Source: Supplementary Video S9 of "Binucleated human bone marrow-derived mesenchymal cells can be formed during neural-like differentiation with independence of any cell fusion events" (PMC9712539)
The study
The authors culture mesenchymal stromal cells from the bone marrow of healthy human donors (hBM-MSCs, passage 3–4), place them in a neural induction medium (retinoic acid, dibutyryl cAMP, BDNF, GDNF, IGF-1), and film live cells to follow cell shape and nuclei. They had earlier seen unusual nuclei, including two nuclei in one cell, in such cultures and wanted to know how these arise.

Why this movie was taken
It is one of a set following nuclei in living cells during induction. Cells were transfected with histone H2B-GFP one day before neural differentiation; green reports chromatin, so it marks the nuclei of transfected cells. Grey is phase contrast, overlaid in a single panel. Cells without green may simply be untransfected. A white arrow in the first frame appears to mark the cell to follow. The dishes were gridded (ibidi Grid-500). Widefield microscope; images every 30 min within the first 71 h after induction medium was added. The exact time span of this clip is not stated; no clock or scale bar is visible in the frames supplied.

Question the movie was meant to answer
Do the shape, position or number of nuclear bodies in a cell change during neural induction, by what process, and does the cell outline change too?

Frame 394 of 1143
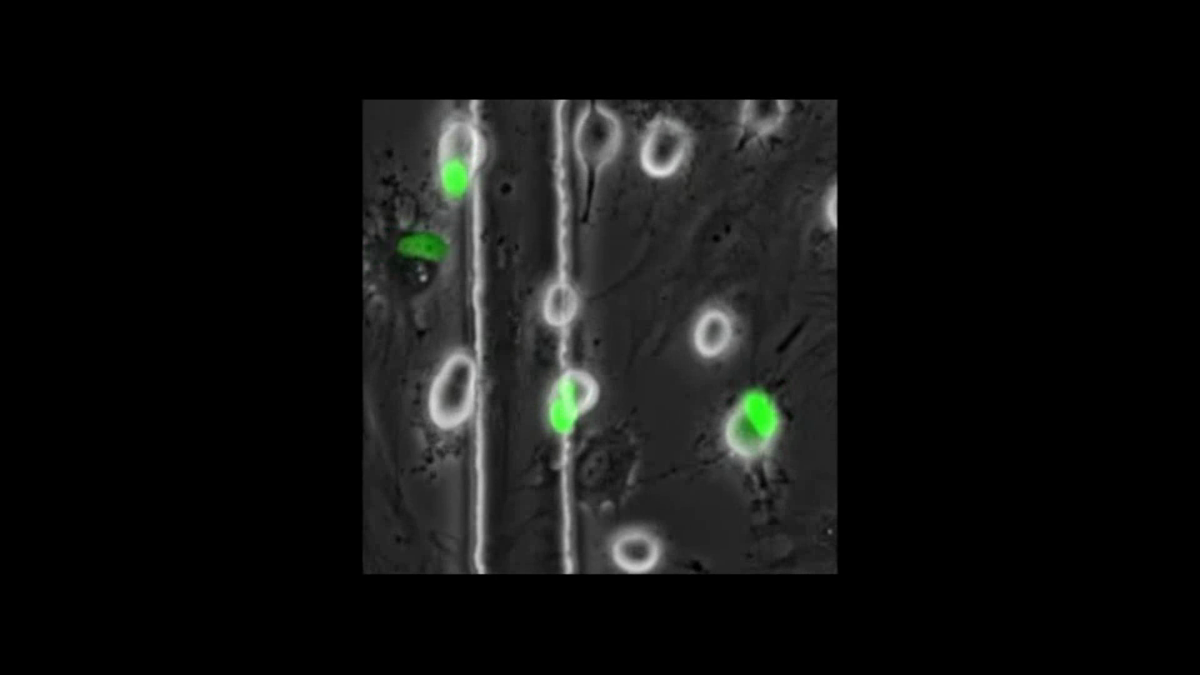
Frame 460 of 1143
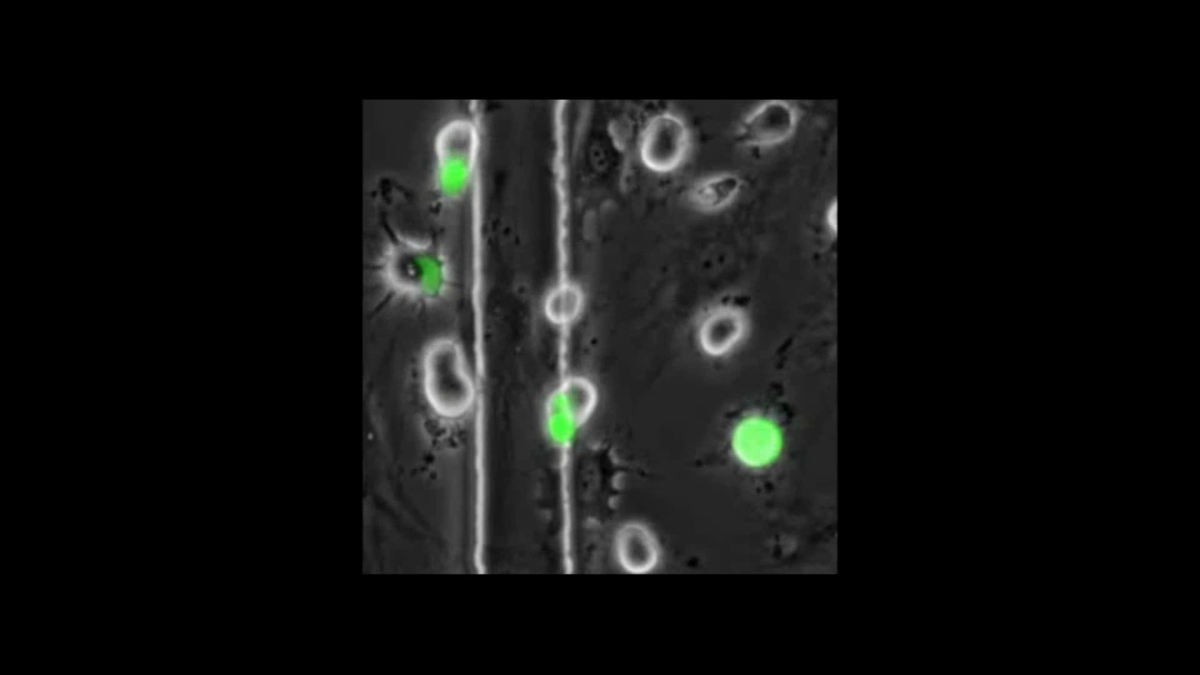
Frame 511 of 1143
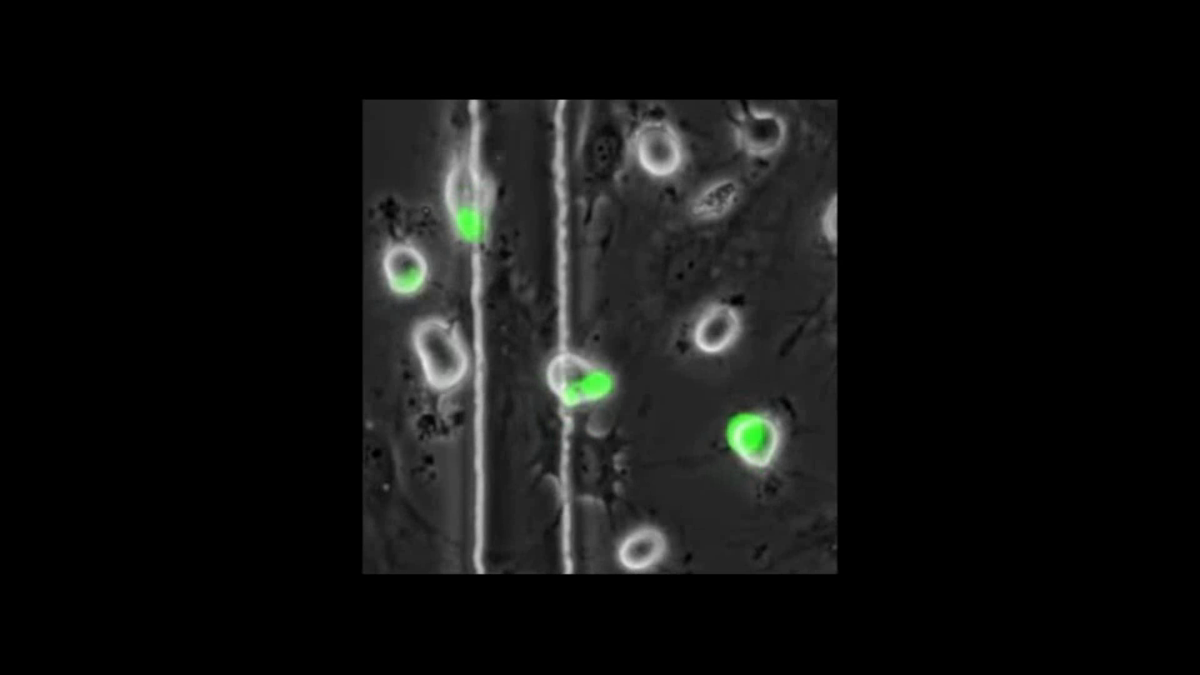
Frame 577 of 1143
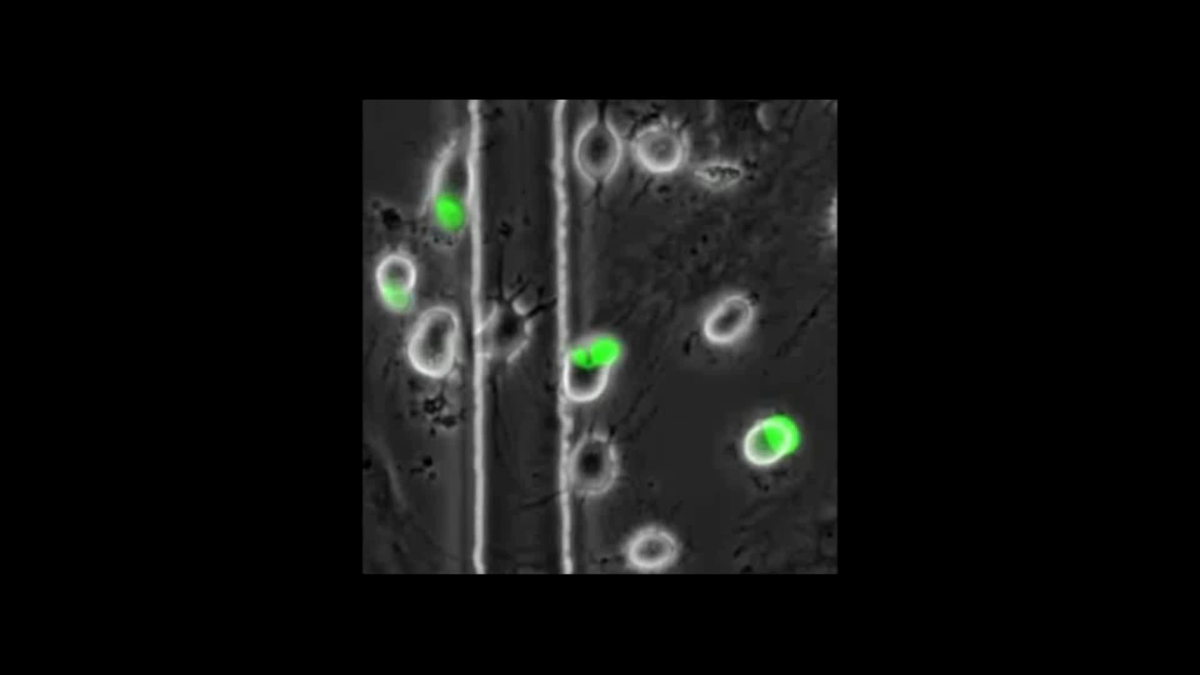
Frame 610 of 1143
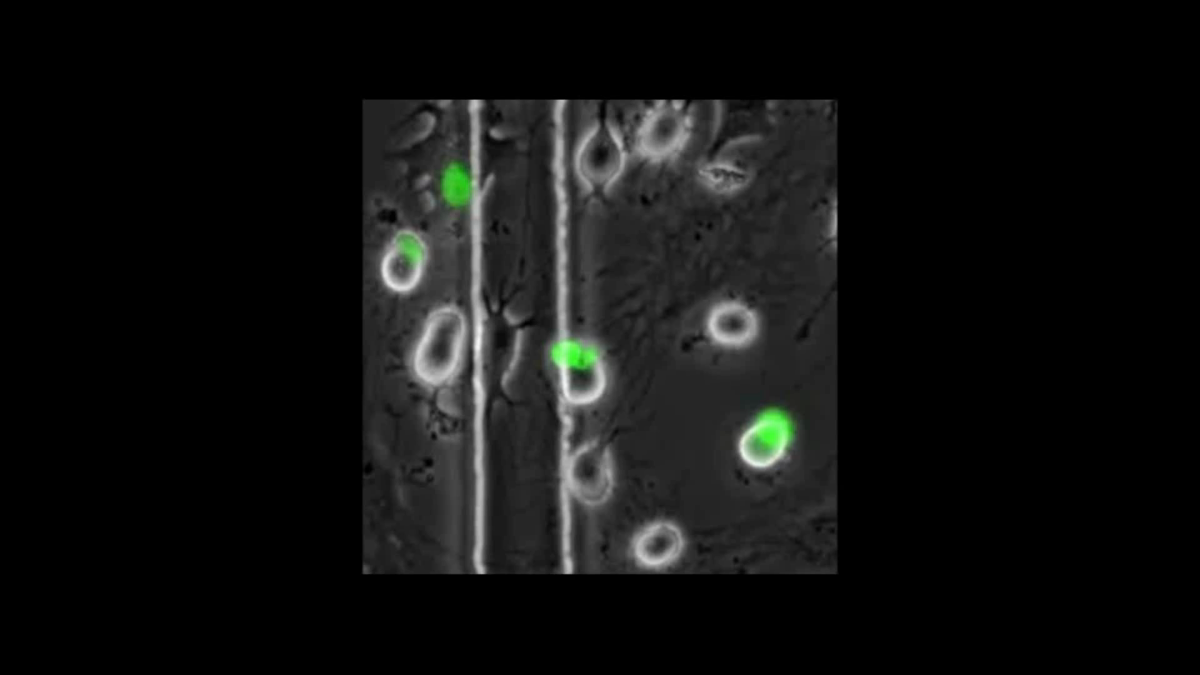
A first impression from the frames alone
One interphase nucleus holds an unequal two-lobed form for about 45 h and appears to pass through two stages: folded or clefted, then two beads on a thin string. Frames show a single H2B-GFP body becoming two-lobed by 394-422, with a cleft and broad contact through about 751. From 820-843 it becomes two nearly spherical lobes on a thin curved bridge (clearest at 875-973), and the lobes later abut again (1070-1102). The smaller lobe looks smaller relative to the larger one at 908-973 than at 519-577. Mitotic figures, cytokinesis and cell fusion are not seen. Inference: rounding of both lobes suggests that a local ring or lamina defect holds the neck while surface tension rounds the rest, and chromatin may shift from the small lobe to the large one. A still image at 940 could be scored as two nuclei. Why one lobed state lasts so long, reversibly spaced and without resolving either way, is unexplained.

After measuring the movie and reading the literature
A lopsided two-lobed nucleus lasts for two days
In one filmed stem cell, the nucleus pinches into one large and one small lobe with no cell division seen, and the lobes move apart and together again for about two days while appearing linked; the source paper shows this same cell.

What cannot be settled comes first. Whether the lobes share one open envelope, what makes the neck, and whether chromatin moves between lobes need stacks, markers and unsaturated images that are not available. Everything measured here comes from one cell.

That cell rounds up early in neural induction, and its nucleus starts to travel around the cell. The movie contains 138 images held for about eight frames each. Poses match the hours printed on the paper's Fig. 6 at half an hour per image, so the first reader's 45 h is right.

The nucleus briefly takes a waisted form at f159-183, returns to a kidney shape, and becomes an unequal pair of lobes at about f367-375. It remains lobed to the end, about 47 h. No mitotic figure, division or fusion is seen at this sampling. The waist is below 0.7 of the small lobe's width in 0 of 43 images before lobing, 0 of 29 at f367-599, 4 of 24 at f609-799, 26 of 30 at f809-1049 and 1 of 12 after; an unlobed neighbour stays near 1.0. Waist falls as the lobes part (rho -0.92), partly by geometry.

Those counts favour the first reader's two stages. Against them, the paper's unmerged green channel shows, by eye, two round bodies with a narrow link at +17 to +26 h, where the overlay suggests broad contact. The overlay is clipped and crosses the bright grid ridge then. I favour one lobed state with changing separation, at 0.65, and keep a real late step at 0.3.

Chromatin passing to the large lobe is not shown: the small lobe's share falls from 0.23 to 0.16, partly recovers to 0.19, and follows clipping. The lobes join at low thresholds in 28 of 28 images but split in 22 of 28 at threshold 100, so a continuous connection is inferred.

The cause is untested. The large lobe often fills a dim bulge beside the bright-rimmed body, though not always late on. Microtubules are a candidate, since retinoic acid lobulation in HL-60 needs them.

By eye, lobed nuclei appear in four of five other movies, S6 only at low zoom; S8 shows a kidney-shaped nucleus.

The finding is in the source paper: Fig. 6 is this cell, lobed from +17 to +60.5 h and described as lobes joined by nucleoplasmic bridges. The group's 2024 paper adds lamina lining and formation in one or two steps. What is left is a measured, reversible neck in a single cell.

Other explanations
These overlap and need not sum to one.
1. True two-step change, cleft first and sustained thread later (about 0.3). For: 0 of 29 against 26 of 30 images with ratio <0.7; abrupt at f809-817. Against: rounded lobes with narrow link in Fig. 6 green at +17 to +26 h; broad contact returns from about f1049.
2. Local ring or lamina defect with surface tension rounding the lobes (about 0.25). For: lobing persists two days and lobes are round. Against: nothing marks a ring; lamina lines such nuclei in PMC10848534, whose text read here gives no neck-specific intensity. Untested.
3. Microtubules indent the nucleus, helped by retinoic acid (about 0.3). For: RA is in the medium; nocodazole blocks RA lobulation in HL-60 and cytochalasin D does not. Against: different cell type, very low lamins A/C and B1. Untested.
4. Two separate nuclei from unseen mitosis or fusion (about 0.05). For: link dim; threshold 100 splits 22 of 28 images. Against: one tracked body becomes lobed gradually, with no dividing or incoming cell seen.
5. Projection of a folded flat nucleus in the late phase (about 0.1). For: single-plane images; lobes may overlap. Against: narrow link in 26 of 30 images at f809-1049.
6. Net chromatin transfer (about 0.15). For: share falls 0.231 to 0.157. Against: partly recovers; tracks clipping.
7. Medium toxicity deforming the nucleus: not excluded; no fragmentation by the end of the film.

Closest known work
PMC9712539 (opened): same cell, lobes, bridge and time span. Left over: only measurements of lobe spacing and waist.
PMC10848534 (opened in part): same group, 2024, same induction. Lobed nuclei form by one or two remodelling sequences (about 14 h, then about 5 h, in its example), lie in different z-planes, are lined by lamina, have fibrillarin specks in each lobe and none in the connecting region, and can become tailed. It also argues that nuclear repositioning is not due to cell rotation. Left over: lobe-by-lobe numbers and the cause of the neck.
PMC516025 (opened in passages): RA lobulation of HL-60 nuclei needs microtubules. Same: RA, interphase lobing. Differs: granulocytic cells, low lamins, and not one nucleus followed live in the passages read.
PMC11647624 (not opened; abstract opening only): vimentin at the concave side of lobulated cancer nuclei; a lead only.

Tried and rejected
Distance-transform splitting failed in most early images because the lobes overlap; a two-component fit with waist search replaced it and gave about 1.0 on an unlobed neighbour. That fit sometimes swaps lobes (share >0.5), so shares are quoted only for ratio <0.7. Green minus red dips over bright phase features because green clips, so valleys were not used as proof of an early cleft. Steady chromatin shift: not supported, not disproved. Repeated frames are held images. Searches on fission, bleb-nucleus and lamina-ring mechanisms gave no closer match.

